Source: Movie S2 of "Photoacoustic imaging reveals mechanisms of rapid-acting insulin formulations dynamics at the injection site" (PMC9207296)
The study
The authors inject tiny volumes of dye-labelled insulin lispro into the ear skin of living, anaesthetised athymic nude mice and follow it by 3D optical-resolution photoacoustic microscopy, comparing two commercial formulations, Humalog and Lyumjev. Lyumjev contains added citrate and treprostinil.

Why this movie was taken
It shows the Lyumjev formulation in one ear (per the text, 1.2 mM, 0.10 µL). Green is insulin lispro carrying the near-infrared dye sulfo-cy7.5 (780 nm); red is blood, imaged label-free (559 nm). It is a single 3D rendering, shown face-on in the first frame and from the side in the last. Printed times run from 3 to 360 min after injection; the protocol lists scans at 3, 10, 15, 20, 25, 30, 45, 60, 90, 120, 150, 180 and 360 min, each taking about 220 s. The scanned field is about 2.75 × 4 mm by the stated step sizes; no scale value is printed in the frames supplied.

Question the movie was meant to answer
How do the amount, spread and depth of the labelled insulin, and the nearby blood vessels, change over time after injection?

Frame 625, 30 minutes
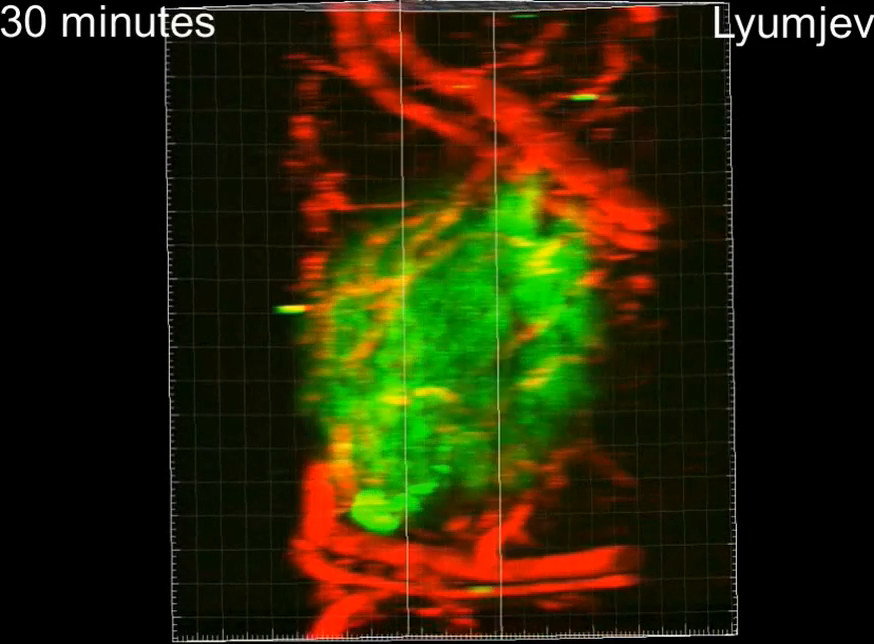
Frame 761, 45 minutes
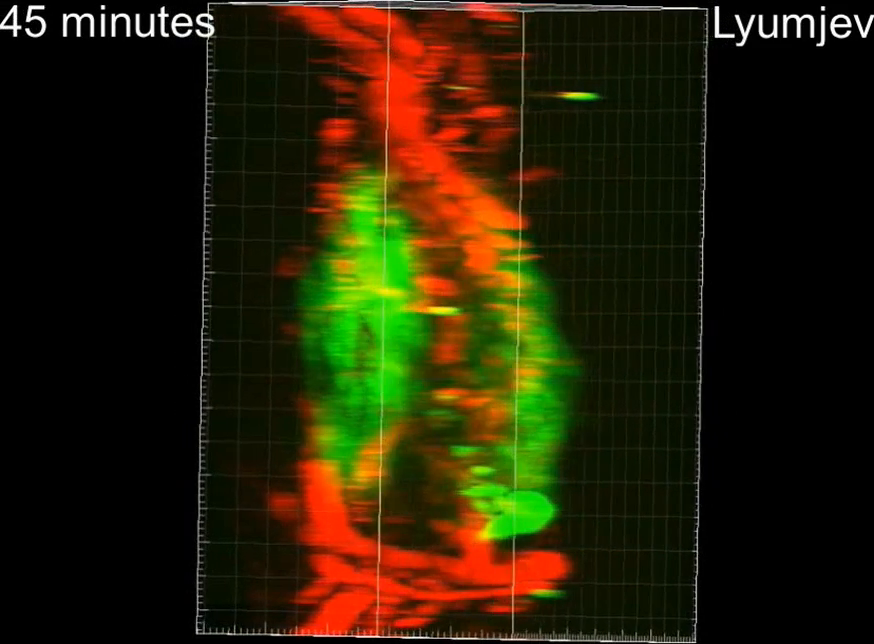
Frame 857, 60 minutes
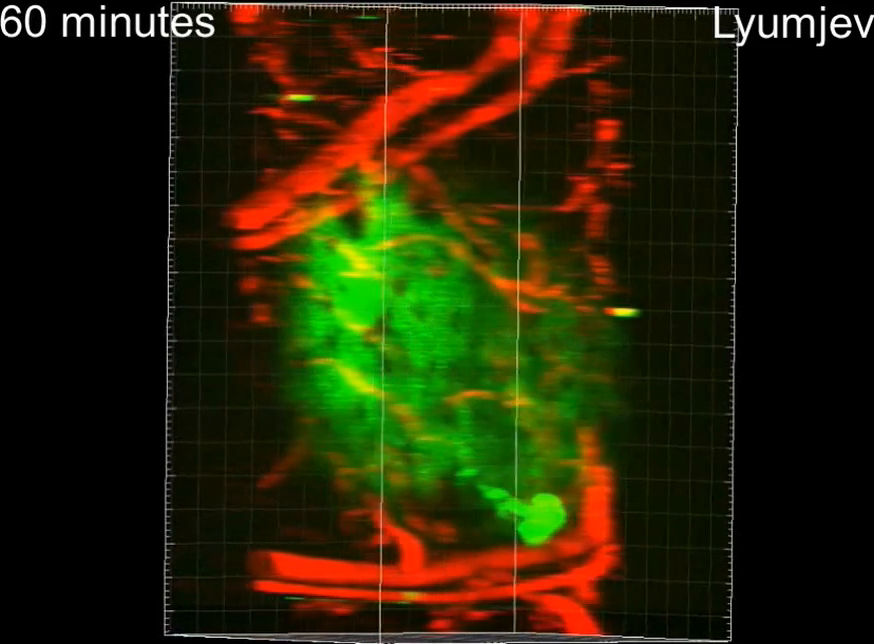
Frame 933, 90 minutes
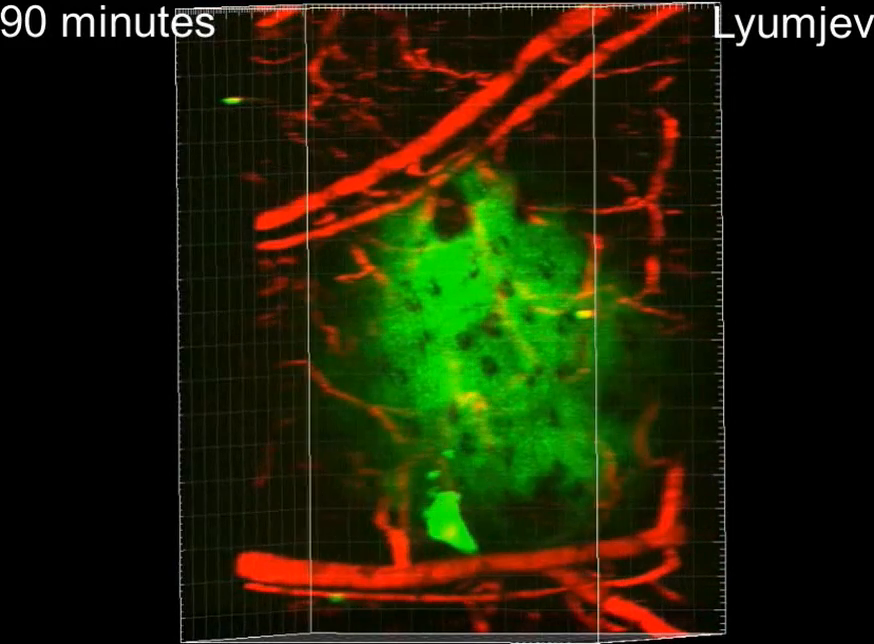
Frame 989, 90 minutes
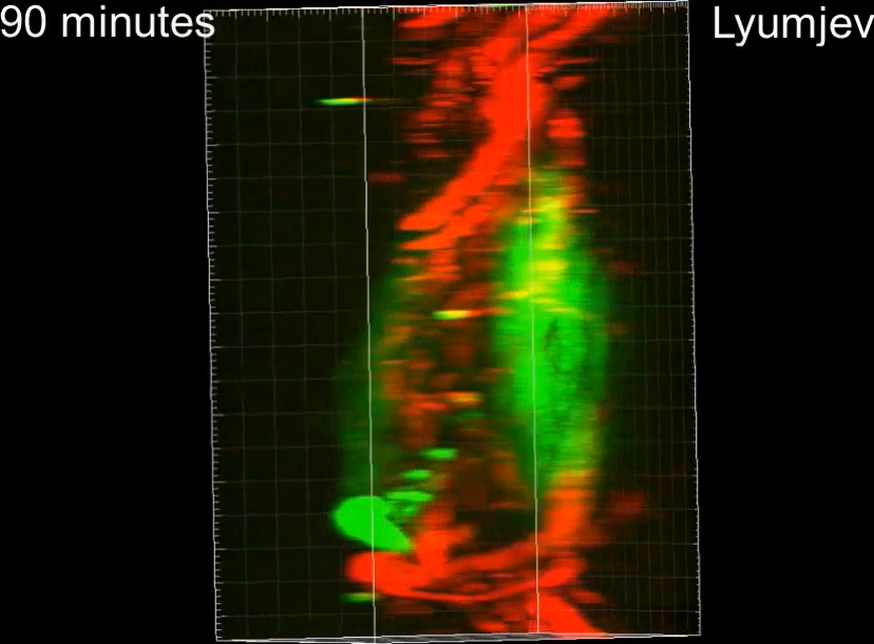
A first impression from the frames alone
One insulin sheet empties by 2 hours while its partner remains strong. Seen: both sheets are strong edge-on at 30 minutes (frame 573). At 60 the lobe-bearing one is dim (793), at 90 a veil (1013) and at 150 barely visible (1233), while the other remains a sharp band. A uniform fall in detection or bleaching should dim both. Most fine vessels lie between the sheets or against the fading one. Inference: one dose may be split into two compartments with different capillary or lymphatic access, so its absorption would have fast and slow parts set by anatomy. Defocus as swelling shifts the fading sheet is the main rival explanation.

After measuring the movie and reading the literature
One of two injected insulin layers fades first
Insulin injected into a mouse ear appears as two stacked layers, and in both ears filmed the layer on the needle side fades within about two hours while the other stays bright, but early light blocking by the first layer and an unequal starting dose could explain much of this without different absorption speeds.

The tests that would settle cause are missing: raw volumes corrected for light loss, low-dose side views, imaging from the other face, one-sided injection, histology. What follows is what two rendered movies allow.

From the side, insulin forms two sheets with vessels between them. The sheet bearing the bright lobe, presumably the needle entry, appears to face the microscope (inference). In the Lyumjev ear its signal falls from 8786 at 30 min to 1245 at 150 min, while the deeper sheet goes from 6227 to 7582; the ratio slides from 4.8 at 10 min to 0.16. The Humalog ear does the same, 3.6 to 0.22. So the observation holds in 2 of 2 ears. But the deeper sheet starts dim and brightens about fivefold in Lyumjev, which clearance cannot do.

Defocus, the first reader's main rival, fails: Humalog sheets barely separate, expansion there is about 1.0x, and the focus is about 350 um deep.

Light blocking is the serious rival. At 1.2 mM, light drops to 1/e in about 15 um, so the upper sheet must shade the lower. In Lyumjev the lower is weakest beneath the thickest upper sheet (rho -0.73), though Humalog shows this weakly (-0.26). The authors used 400 uM for quantification to stay optically thin.

Does shading suffice? I fitted two stacked absorbing layers. In Lyumjev, equal clearance plus shading and a larger deep dose fits as well as two speeds (AIC -45.0 each). In Humalog two speeds fit better (-71.7 against -50.3). Equal decay at the published rate leaves too much upper signal late, in both ears. With twelve correlated, display-compressed values per ear this is indicative: unequal speed is preferred in 1 of 2 ears. Transfer between layers, edge-only detection and a changing dye coefficient remain open. Nothing here measures capillary or lymphatic access.

Fig 2C prints the asymmetry, but the text discusses it only as expansion, and the kinetics pool the bolus. All supplied figures were opened; the supplementary figures were unavailable. Mouse ears have two skin layers with separate circulations, and dermal insulin peaks earlier than subcutaneous, so layer-dependent uptake is a familiar idea. I found no paper describing one dose split this way. What is new is modest: naming and measuring an unmentioned asymmetry, and a warning that 1.2 mM side views cannot be read as local amounts.

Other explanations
Percentages are for each as the main cause; the remainder is mixtures or unknown.
1. Shadowing plus an initially larger deep dose, same clearance speed in both layers: about 30%. For: ties with the two-speed model in Lyumjev, 15 um 1/e depth, fivefold lower rise, clipping. Against: much worse fit in Humalog; needs most of the dose deep from the start.
2. Net transfer of insulin from upper to lower layer: about 10%, possibly additive. For: the lower rises as the upper falls. Against: unshadowing predicts the same rise; not separable here.
3. Defocus as swelling lifts the upper sheet (first reader's main rival): under 5%. Against: Humalog fades alike with sheet separation 67-78 px, versus 114 to 183 px in Lyumjev; Humalog expansion about 1.0x in Fig 2D; 780 nm depth of focus about 350 um. The lobe is only weak evidence because it is near the ceiling.
4. Bleaching: under 3%. The text says no signal loss over 21 sessions in a dead ear (Fig S1 cited, not seen).
5. Band-limited 42 MHz detection showing only the two edges of one slab: about 5%; vessels lie between the sheets, but not excluded.
6. Layer-dependent change of the dye's absorption coefficient: not excluded; the same group invoked such a change for an antibody with this dye (PMC10704085).

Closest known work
NEAREST: PMC9207296 (source, opened) already prints the asymmetry in Fig 2C. What is left as new is its description, the per-sheet numbers, and the question whether layers clear at different speeds.
- PMC4529466 (opened at passages): intradermal insulin aspart peaks earlier than subcutaneous in people (Tmax 28.5 versus 47.7 min). Same principle that tissue layer sets uptake speed; differs in species, separate doses, plasma readout.
- PMC3581585 (opened at passages): mouse ear is two skin layers with independent blood and lymph circulations. No insulin and no clearance comparison.
- PMC12305209 (opened at passages): fluence decay and optical shadowing as photoacoustic artefacts, in general.
- PMC9534965 (opened): same lab, labelled antibody in the ear, 300 um depth of focus; no layer-specific clearance in passages read.
- PMC10704085 (opened at passages): same lab; quantification failed, attributed to changing absorption coefficient; no layer result in passages read.
- PMC8654485 (opened at passages): clearance by tracer size and tissue in tail and knee; not one dose split in layers.

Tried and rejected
- Defocus by swelling: rejected, Humalog fades the same way without moving apart.
- Global gain: background drifts, but the sheets move oppositely.
- Saturation: almost no pixels above 250, but green plateaus near 210, so clipping stays a caveat.
- Shadow test: clear in Lyumjev, weak in Humalog.
- Equal-clearance model: could NOT be rejected in Lyumjev; disfavoured in Humalog.
- Lyumjev separate-decay fits are not perfect either: they predict a 150 min ratio of 0.01-0.07 against 0.16 seen.
- Face-on green area mixes both sheets; not used. Humalog frame 1453 is not edge-on; discarded.
- Searches for two-layer clearance of an injected depot found no report.

